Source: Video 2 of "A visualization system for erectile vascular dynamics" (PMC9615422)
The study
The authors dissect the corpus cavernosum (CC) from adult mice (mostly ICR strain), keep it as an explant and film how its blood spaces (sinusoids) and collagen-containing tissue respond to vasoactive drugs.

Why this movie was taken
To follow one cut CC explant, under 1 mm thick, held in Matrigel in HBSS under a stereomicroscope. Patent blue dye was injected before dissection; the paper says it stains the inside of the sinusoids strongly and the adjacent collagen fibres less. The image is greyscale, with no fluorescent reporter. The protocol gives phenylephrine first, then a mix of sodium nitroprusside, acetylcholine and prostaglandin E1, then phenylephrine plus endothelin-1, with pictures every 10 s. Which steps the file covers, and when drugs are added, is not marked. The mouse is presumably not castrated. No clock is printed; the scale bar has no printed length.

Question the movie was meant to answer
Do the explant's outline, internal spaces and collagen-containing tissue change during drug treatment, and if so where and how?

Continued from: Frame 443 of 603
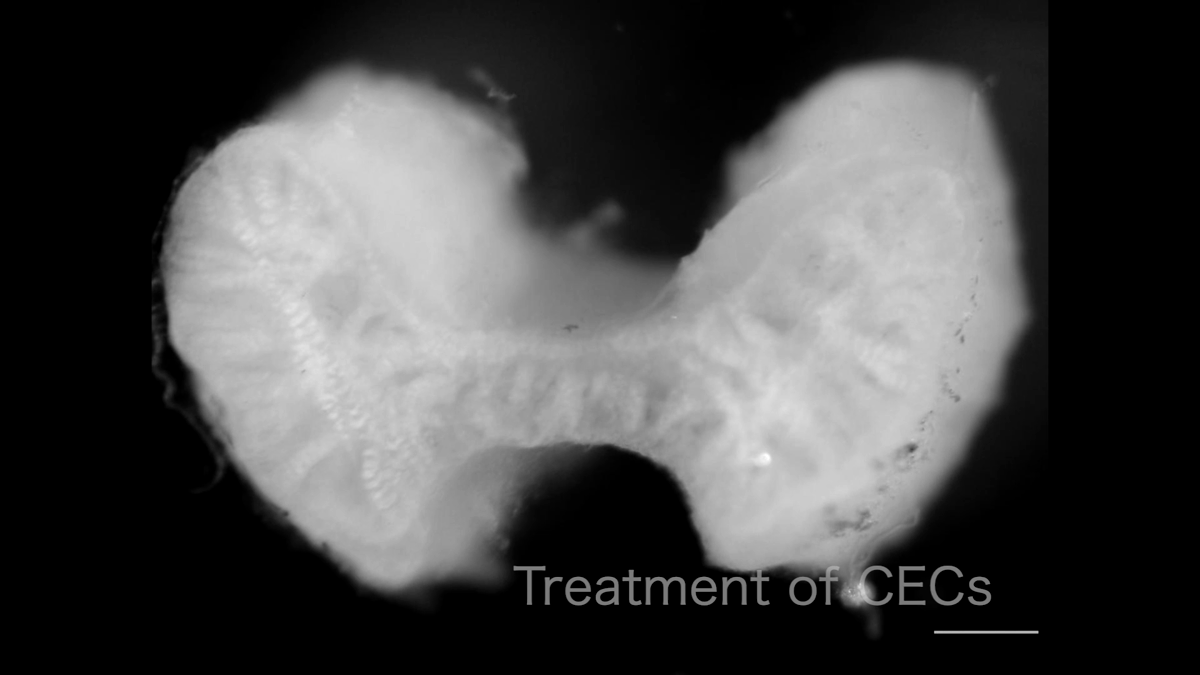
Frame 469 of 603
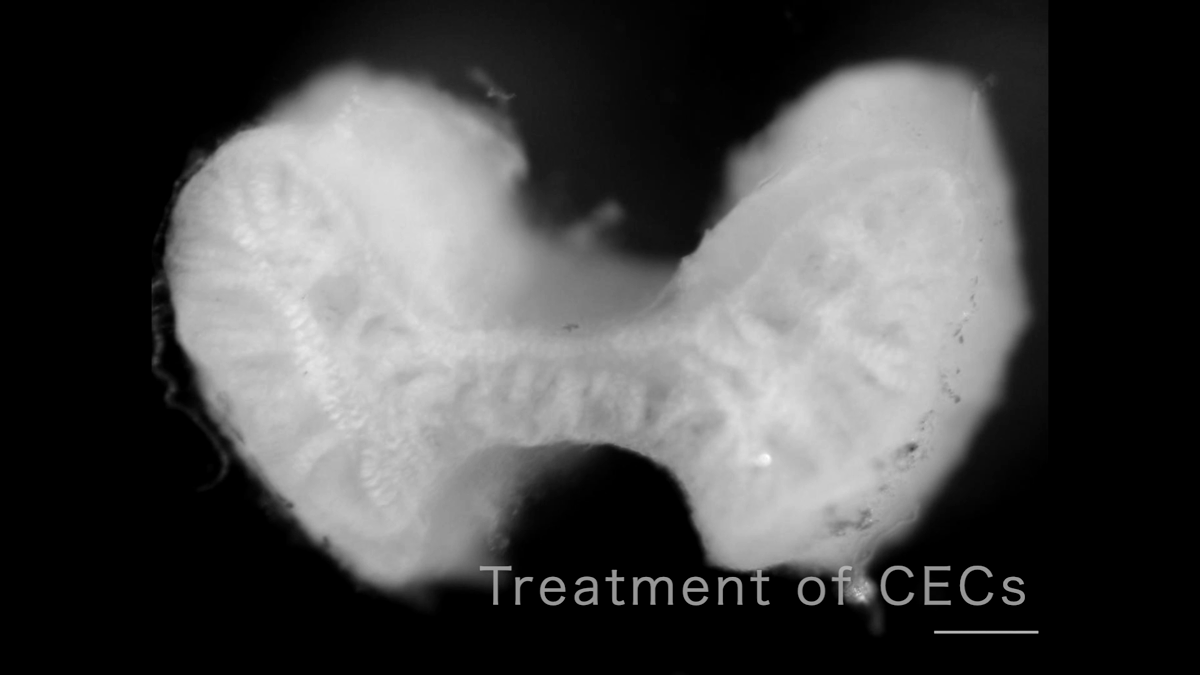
The lobe with the long rippled band abruptly draws in, the first movement consistent with smooth muscle regaining tone after the CECs were announced. The explant holds its plateau for most of the interval; then, within one 10 s picture, this lobe's free edge and lower margin give back about two fifths of their earlier spread. That step comes 10 minutes after the probable relaxant addition, and probably at or just after constrictor was added. A jolt cannot explain it, because the open-pocketed lobe and the bridge stay almost in place. The outside strand follows the rim part of the way.

The lower half of the long band shortens by about 3%, so its slack collagen is folding more tightly as the muscle shortens. The dark pocket beside the band has not narrowed yet, so the contraction starts in the outer tissue nearest the bath, where agonist should arrive first.

Phenylephrine and endothelin-1 are probably raising calcium and sensitising myosin to it. This lobe also spread sooner than the other, so drug may reach it earlier or its muscle may be more responsive. The reversal favours active tone over simple swelling.

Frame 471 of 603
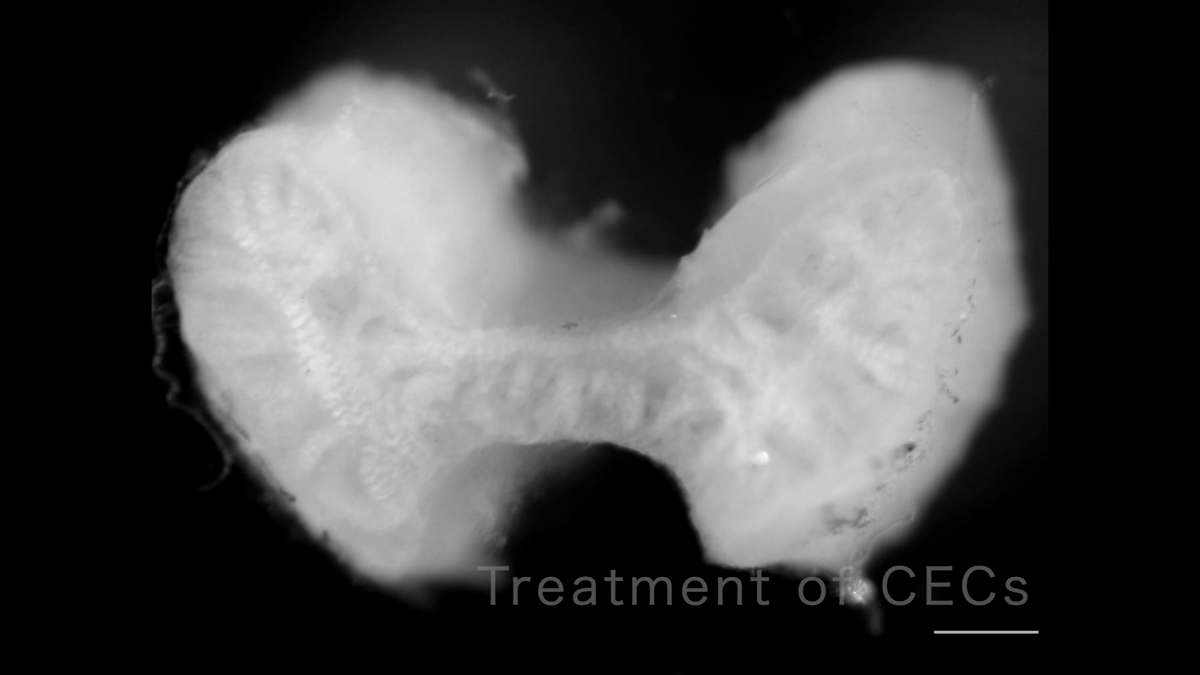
The contraction spreads inward in the lobe with the long rippled band, and the dark pocket beside the band, probably a sinusoid, now begins to close. Within one 10 s picture the pocket shortens by about 5% and loses roughly a third of the area it had gained, whereas a picture earlier only the outer tissue had moved. The free edge, lower margin and lower end keep pulling in at about the same or a slightly slower pace than in the first step.

The long band shortens again, by nearly 2%, and is back near its length before the relaxants, with its ripples closing up as slack collagen does when it is folded. The outside strand is drawn along with the rim.

This inward progress suggests that agonist is reaching deeper muscle and that calcium-driven cross-bridge cycling is recruiting more cells; neither is measured here. Narrowing of a blood space, together with retreat of the margin, strengthens the case for active tone over passive swelling. The open-pocketed lobe's outer rim is still in place, but its lower end has begun to lift, and the bridge holds its form.

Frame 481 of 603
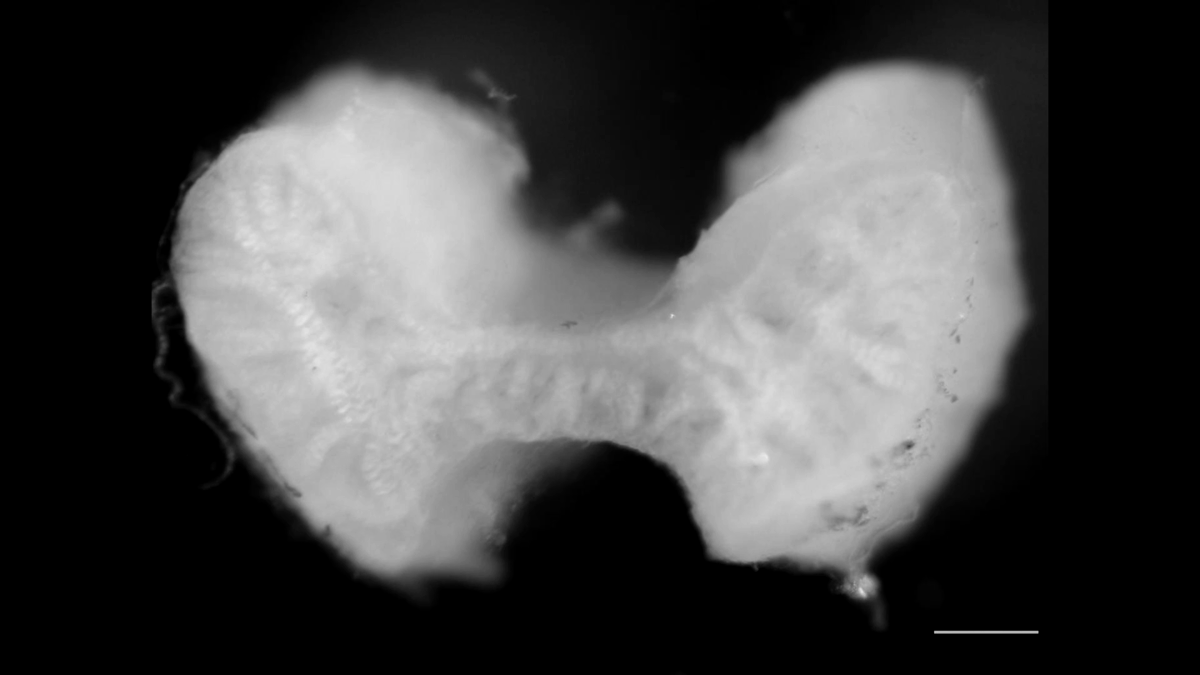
The contraction continues, and the second lobe is clearly joining it. In the lobe with the long rippled band, the free edge and lower margin keep drawing toward the bridge. The band now moves at least as far as the rim, and the dark pocket beside it, probably a sinusoid, narrows to nearly its size before the relaxants. Shortening has therefore spread inward, into the muscle around the band and pocket, rather than remaining mainly near the rim. The short bundle below also rises and shortens by about 5%, so its crimp tightens.

In the open-pocketed lobe, the lower end, hanging bead and lowest dark specks retreat toward the bridge, although the outer rim barely moves. This staggered start fits uneven drug access or muscle sensitivity.

Over about 20 s the free edge is slowing while the lower end keeps its pace. The outside strand continues to follow the rim, probably tethered to it or the gel.

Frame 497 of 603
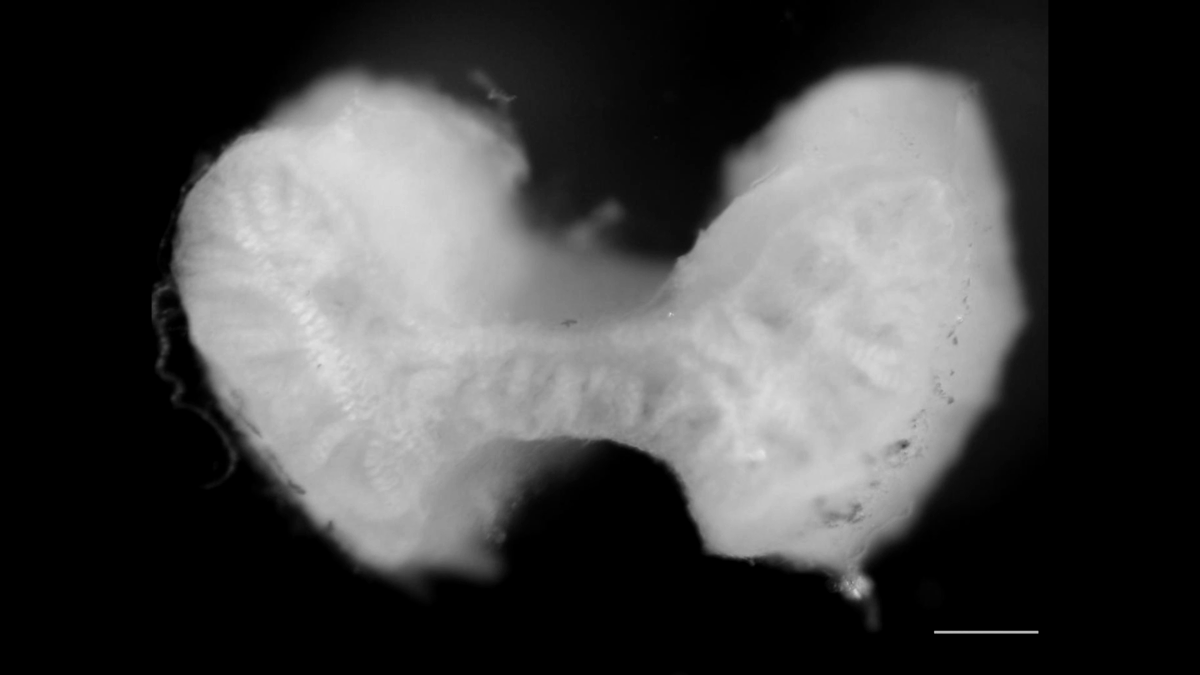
The contraction now involves both lobes at a similar pace. In the open-pocketed lobe, the lower end, lowest dark specks and embedded bead all move toward the bridge, and the upper margins of both lobes begin to come down for the first time. The bridge changes little. The outer rim retreats less than the specks inside it, so the muscle probably shortens mainly in the lower sinusoidal tissue, and the softer, deeper-looking margin lags behind.

The lower inner corner does not simply retrace its earlier path. It rises but continues toward the midline, so the lobe is being pulled obliquely rather than shrinking evenly, perhaps because muscle bundles there run toward the bridge.

In the other lobe, rim and long band creep inward, more slowly at the rim, and the lower end keeps rising. The dark pocket beside the band, probably a sinusoid, has closed back to about its size before the relaxants, and the collagen stays crimped. The slowing pace, over about 30 s, fits constrictor signalling that builds tone and then sustains it. Reversal in both lobes further favours muscle tone over swelling.

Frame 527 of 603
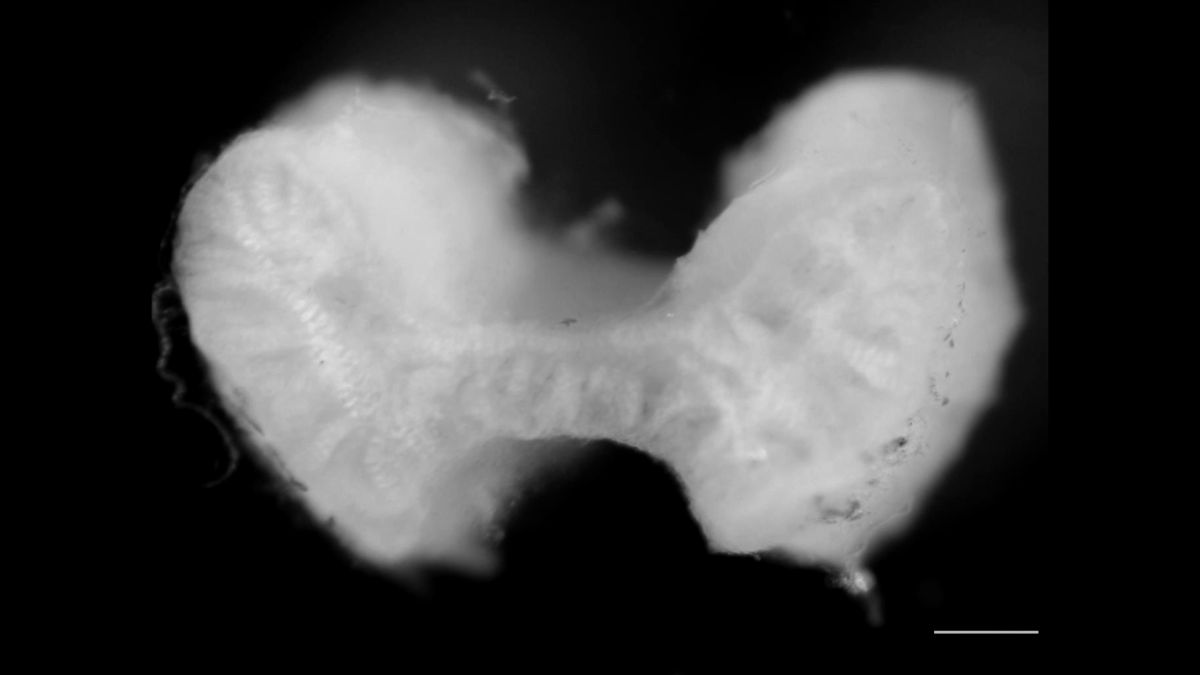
The explant is still contracting, now more evenly, as expected if the constrictors are sustaining smooth-muscle tone in both lobes. Their lower ends, the short rippled bundle and the lowest dark specks draw up toward the bridge, while their upper margins edge down toward it. This approach from opposite sides cannot be drift. The bridge hardly changes, perhaps because it holds less responsive muscle or because the two lobes pull on it in balance.

The open-pocketed lobe's lower inner corner now backs away from the midline as it rises, retracing its relaxation path, so the oblique pull was at most transient.

In the other lobe, shortening is clearest below the long band, while the outermost edge barely moves. This lobe has now drawn in slightly past its size before the relaxants, and the dark pocket beside the band, probably a sinusoid, has become several percent smaller than it was then. The combined constrictors therefore seem to produce more tone here than the muscle held earlier. Its collagen remains crimped, still without load. The pace is slow over about 1 minute, which fits tonic tone; in corpus cavernosum, Rho-kinase helps keep the muscle contracted (PMC3328245).

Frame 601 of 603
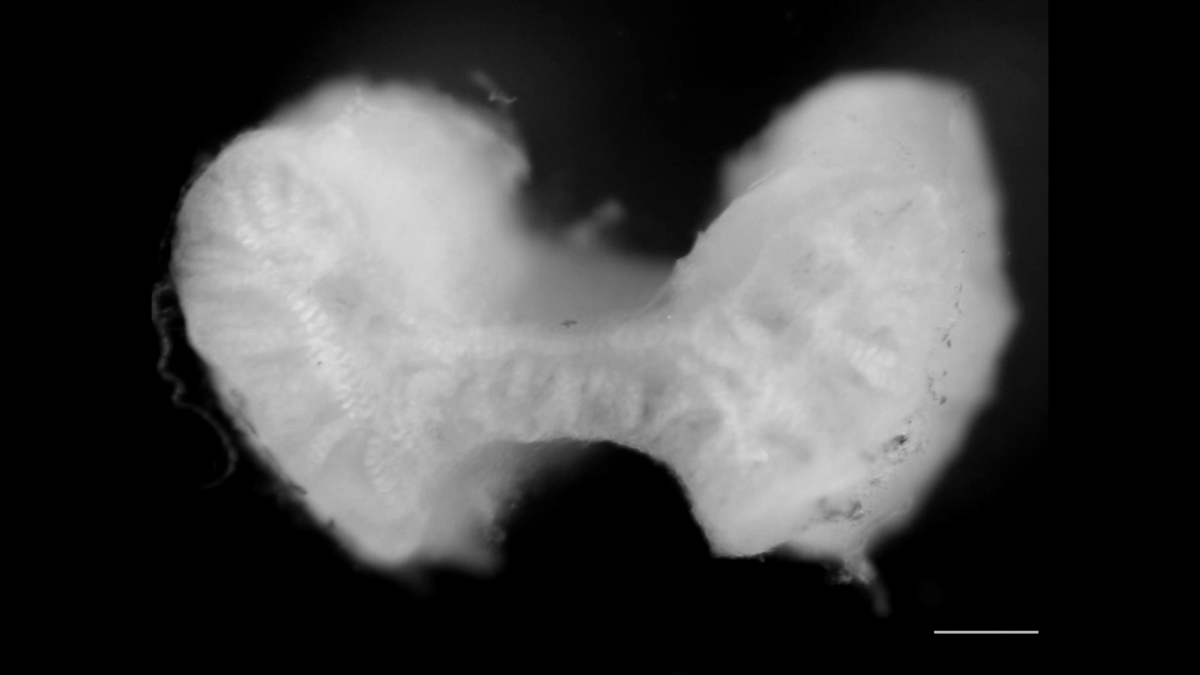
The explant approaches a new balance, as tonic smooth muscle does when constrictor drive is opposed by compressed matrix and trapped fluid, but the two lobes reach it differently. The open-pocketed lobe is still shrinking slowly: its soft outer rim draws in, while the dark specks inside it hardly move. The margin that lagged behind the specks is now catching up, probably as passive tissue pulled by muscle already shortened inside it. The hanging bead also retracts and dims, perhaps tucking out of focus.

The other lobe reaches its smallest size part-way through and then eases back a little. Its free edge and lower end give back a small part of the contraction, the short bundle lengthens slightly, and the dark pocket beside the long band reopens by about 3%. The lower end of the open-pocketed lobe sags too. Fading constrictor response, elastic rebound or settling could each cause this. The long band stays crimped.

Over about 2.5 minutes most of the tone has held, probably helped by Rho-kinase. Spreading followed by largely sustained retraction, with a sinusoid-like pocket opening and then closing, favours reversible muscle tone over swelling alone, and the lobes change far more than the bridge.

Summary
Erectile tissue balances smooth-muscle tone against an elastic collagen matrix; constrictors shrink its sinusoids, while nitric oxide and prostaglandin let them widen. Without blood pressure, this explant probably moved through muscle tone, matrix recoil and fluid exchange alone. Each picture is held for five frames, so at 10 s per picture the movie covers about 20 minutes.

For about 5 min the explant stayed nearly still, apart from a slow inward creep of under 1% of its width, probably under phenylephrine. "RECs", probably the relaxant mix, were announced by frame 153, and a brief disturbance at about 5.5 min (frame 167) probably marks their addition. Spreading began 20–30 s later, was clear by frame 187 (6 min), slowed by frame 291 (10 min) and held a plateau until about 15.5 min. "CECs", probably phenylephrine plus endothelin-1, were announced by frame 443 (15 min). The lobe with the long rippled band retracted abruptly at frames 466–471 (15.5 min); the open-pocketed lobe followed over the next minute or so. By frame 601 (20 min) both were close to their size before the relaxants. This reversal favours regulated muscle tone over simple swelling; mouse corpus cavernosum explants are known to contract to phenylephrine and relax to nitroprusside repeatedly (PMC10472535).

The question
Largely yes. The outline changes: after the relaxants the full width grows by about 3.5% and each lobe's outline by about 5% in area, then most of this is lost after the constrictors. Movement is greatest at the rims and lower ends, and the bridge changes its length by only about 1%. Internal spaces change too. The dark pocket beside the long band, probably a sinusoid, opens by almost 20% in area, mostly within the first minute of spreading. It closes again within about 30 s of the first constriction, then becomes several percent smaller than before the relaxants; a crescent-shaped pocket next to it also opens. In the open-pocketed lobe, pocket edges are too soft to measure securely. Collagen-containing tissue moves with the lobes: the long band lengthens by about 3% and shortens back, and the short bundle below it lengthens by about 5% and then shortens past its earlier length, but the long band never loses its ripples. Drug identity and addition times are inferred from titles and one-picture disturbances, and there is no vehicle control. A second explant filmed in the same paper also spreads and then draws in.

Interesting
1. The lobes respond out of step. The band-containing lobe reached half its spread in about 50 s, against about 90 s for the other, and half its retraction in about 20 s, against about 90 s. Uneven drug access or different muscle sensitivity could explain this. I am fairly sure of the order, not the cause. Tracking a fluorescent tracer alongside lobe movement, in turned or thinner slices, would separate them.

2. The long band stays crimped even at full expansion, so relaxation alone may leave collagen slack, with pressure needed to load it. I am fairly sure of the crimp, less so of its mechanical meaning. Second-harmonic imaging during stepwise stretch or sinusoidal perfusion could test this.

3. In the band-containing lobe, constriction begins in the outer tissue and reaches the pocket beside the band one picture, about 10 s, later. Agonist diffusing in from the bath would do this, as would stiffer tissue around the pocket. I am fairly sure of the order. Calcium imaging across the slice, or releasing caged agonist everywhere at once, would tell them apart.

